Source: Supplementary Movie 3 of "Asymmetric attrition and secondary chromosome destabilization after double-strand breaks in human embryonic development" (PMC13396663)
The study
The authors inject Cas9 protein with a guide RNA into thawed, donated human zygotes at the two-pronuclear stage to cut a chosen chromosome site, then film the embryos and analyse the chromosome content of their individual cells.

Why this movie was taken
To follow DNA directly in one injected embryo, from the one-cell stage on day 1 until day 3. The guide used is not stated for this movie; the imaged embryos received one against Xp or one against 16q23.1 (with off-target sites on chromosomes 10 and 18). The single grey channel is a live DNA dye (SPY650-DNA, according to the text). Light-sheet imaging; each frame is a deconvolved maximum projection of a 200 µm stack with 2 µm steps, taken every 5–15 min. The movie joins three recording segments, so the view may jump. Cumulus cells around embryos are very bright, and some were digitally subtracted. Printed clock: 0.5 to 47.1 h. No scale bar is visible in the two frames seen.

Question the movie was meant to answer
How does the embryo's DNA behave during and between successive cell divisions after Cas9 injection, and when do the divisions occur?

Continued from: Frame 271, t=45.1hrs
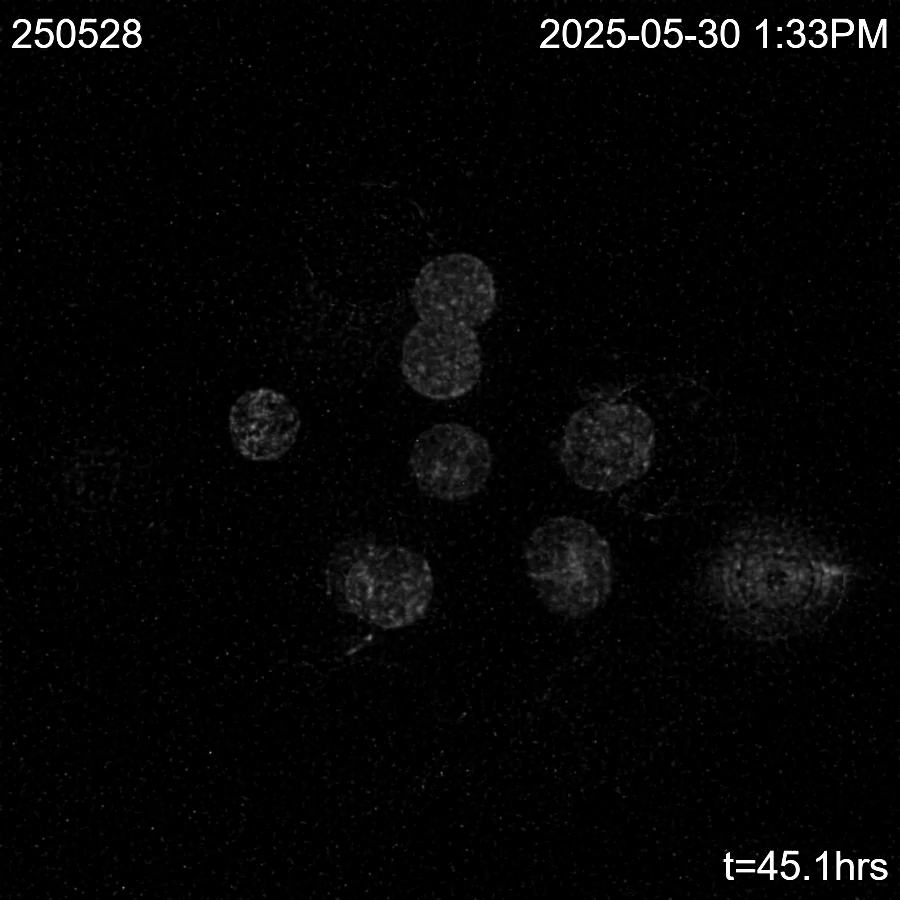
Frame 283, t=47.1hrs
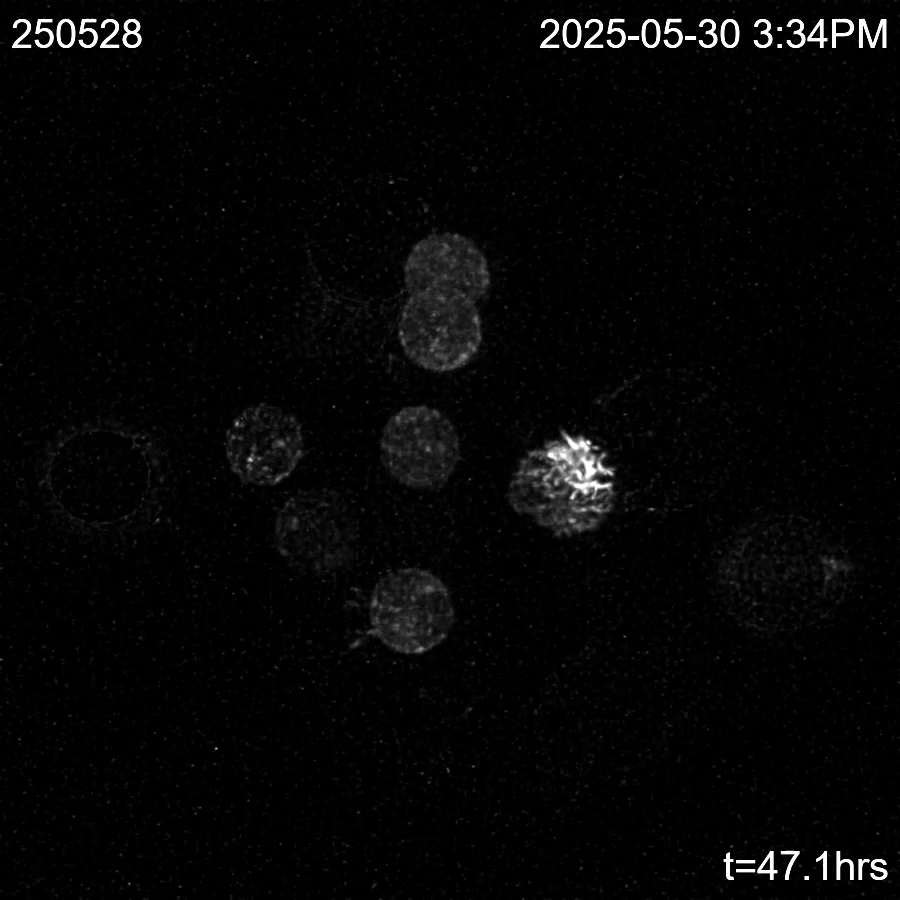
The embryo has begun its fourth round of mitoses: one blastomere has entered prometaphase, and its overlapping neighbour is now in prophase. Of these two large nuclei, one became more granular by 46.8 h but kept a round outline; at 46.9 h an intensely stained chromosome cluster with projecting arms had taken its place, so its envelope probably broke down within about ten minutes. The other was still a dim round nucleus then and is filled with threads at 47.1 h, only minutes behind, although overlap now blurs which chromosomes belong to which cell. They are probably the leading cell's daughters, about 15.5 h after its anaphase.

The six other nuclei remain in interphase. The hidden daughter of the last division has re-emerged as a dim, separate nucleus, confirming that it was neither lost nor fused; its clearer sister has grown slightly.

Cas9 injection thus did not stop this embryo cycling, but division became increasingly asynchronous. No micronucleus is clear at this moment, although small DNA bodies outside nuclei were seen earlier; which chromosome they carried needs single-cell analysis.

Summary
A human zygote passes its DNA on by repeated cleavage: chromosomes condense, a spindle separates sister chromatids, and nuclei re-form and swell before the next round. Here diffuse pronuclear chromatin condensed by 4.5 h, formed a plate by 4.9 h and separated at 6.2 h, giving two nuclei.

The second mitoses were slightly out of step. The leading cell's anaphase fell in a gap between 19.0 and 20.8 h; its sister was in anaphase at 20.8 h. Four main nuclei were present by 21.6 h.

The third round was widely staggered: probable anaphase at about 31.4 h, then segregation by 35.1, 40.6 and 44.1 h, giving eight main nuclei. One cell entered its fourth mitosis at 46.9 h.

Small DNA bodies lay outside the main nuclei after the first mitosis and after the late sister's third mitosis, probably as micronuclei. Membranes were not labelled, so cell numbers are inferred from nuclei. DNA repair and replication were not reported.

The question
The movie answers it partly. Timing is clear to within minutes for most divisions, with one anaphase missed. The main chromosome sets repeatedly condensed, separated and returned to round nuclei, so the Cas9-injected embryo kept cycling, increasingly asynchronously.

Segregation was probably not complete. A speck between the two-cell nuclei at 7.2 h was followed, with gaps, to 19.0 h, compacting at 15.4 h. A faint body beside one four-cell nucleus (30.6–31.7 h) was followed by dots off its chromosome cluster (32.1–32.4 h). A speck then stayed near the spindle's midplane at 34.9–35.3 h and settled beside one daughter nucleus by 36.3 h, reappearing there at 40.3–40.8 h. Whether these are one lineage, and whether they carry the cut chromosome, cannot be told from a DNA dye. Micronuclei and lagging chromosomes also arise in human embryos without Cas9 (PMC9643329).

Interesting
1. One two-cell lineage fell far behind: a lag of perhaps an hour or two in the second mitosis became roughly 5–13 h in the third, mostly spent in interphase. Third anaphases spread over about 13 h here, against about 6 h (35.3–41.4 h) in the normally developing control embryo of the same study. Inherited damage with checkpoint signalling could explain this, or natural variation; two embryos cannot decide. The timing is fairly sure, the cause unknown. Test with more uninjected and non-cutting controls, γH2AX markers and lineage-matched sequencing.

2. Nuclei that looked multi-bodied gave single chromosome clusters at 30.1 and 43.3 h, so separately enclosed chromosomes may rejoin one spindle. The control embryo shows the same: a three-bodied nucleus condensed into adjoining clusters that merged into one rosette. Multi-bodied nuclei are therefore not specific to Cas9, and one such cell here divided first and the other last, so shape alone does not explain delay. Confidence is moderate to good. Test with a nuclear-envelope marker and the original 3D stacks.

3. The late sister held metaphase until 34.9 h, about three hours after envelope breakdown, and left a speck near its midplane that probably became a micronucleus. Other human embryos took a median of 105 min from envelope breakdown to anaphase in the second mitosis (PMC9643329). The long metaphase and the speck's persistence are fairly sure; that it is an acentric Cas9 fragment, or caused the delay, is not. Test with centromere and target-arm labels plus checkpoint inhibition.

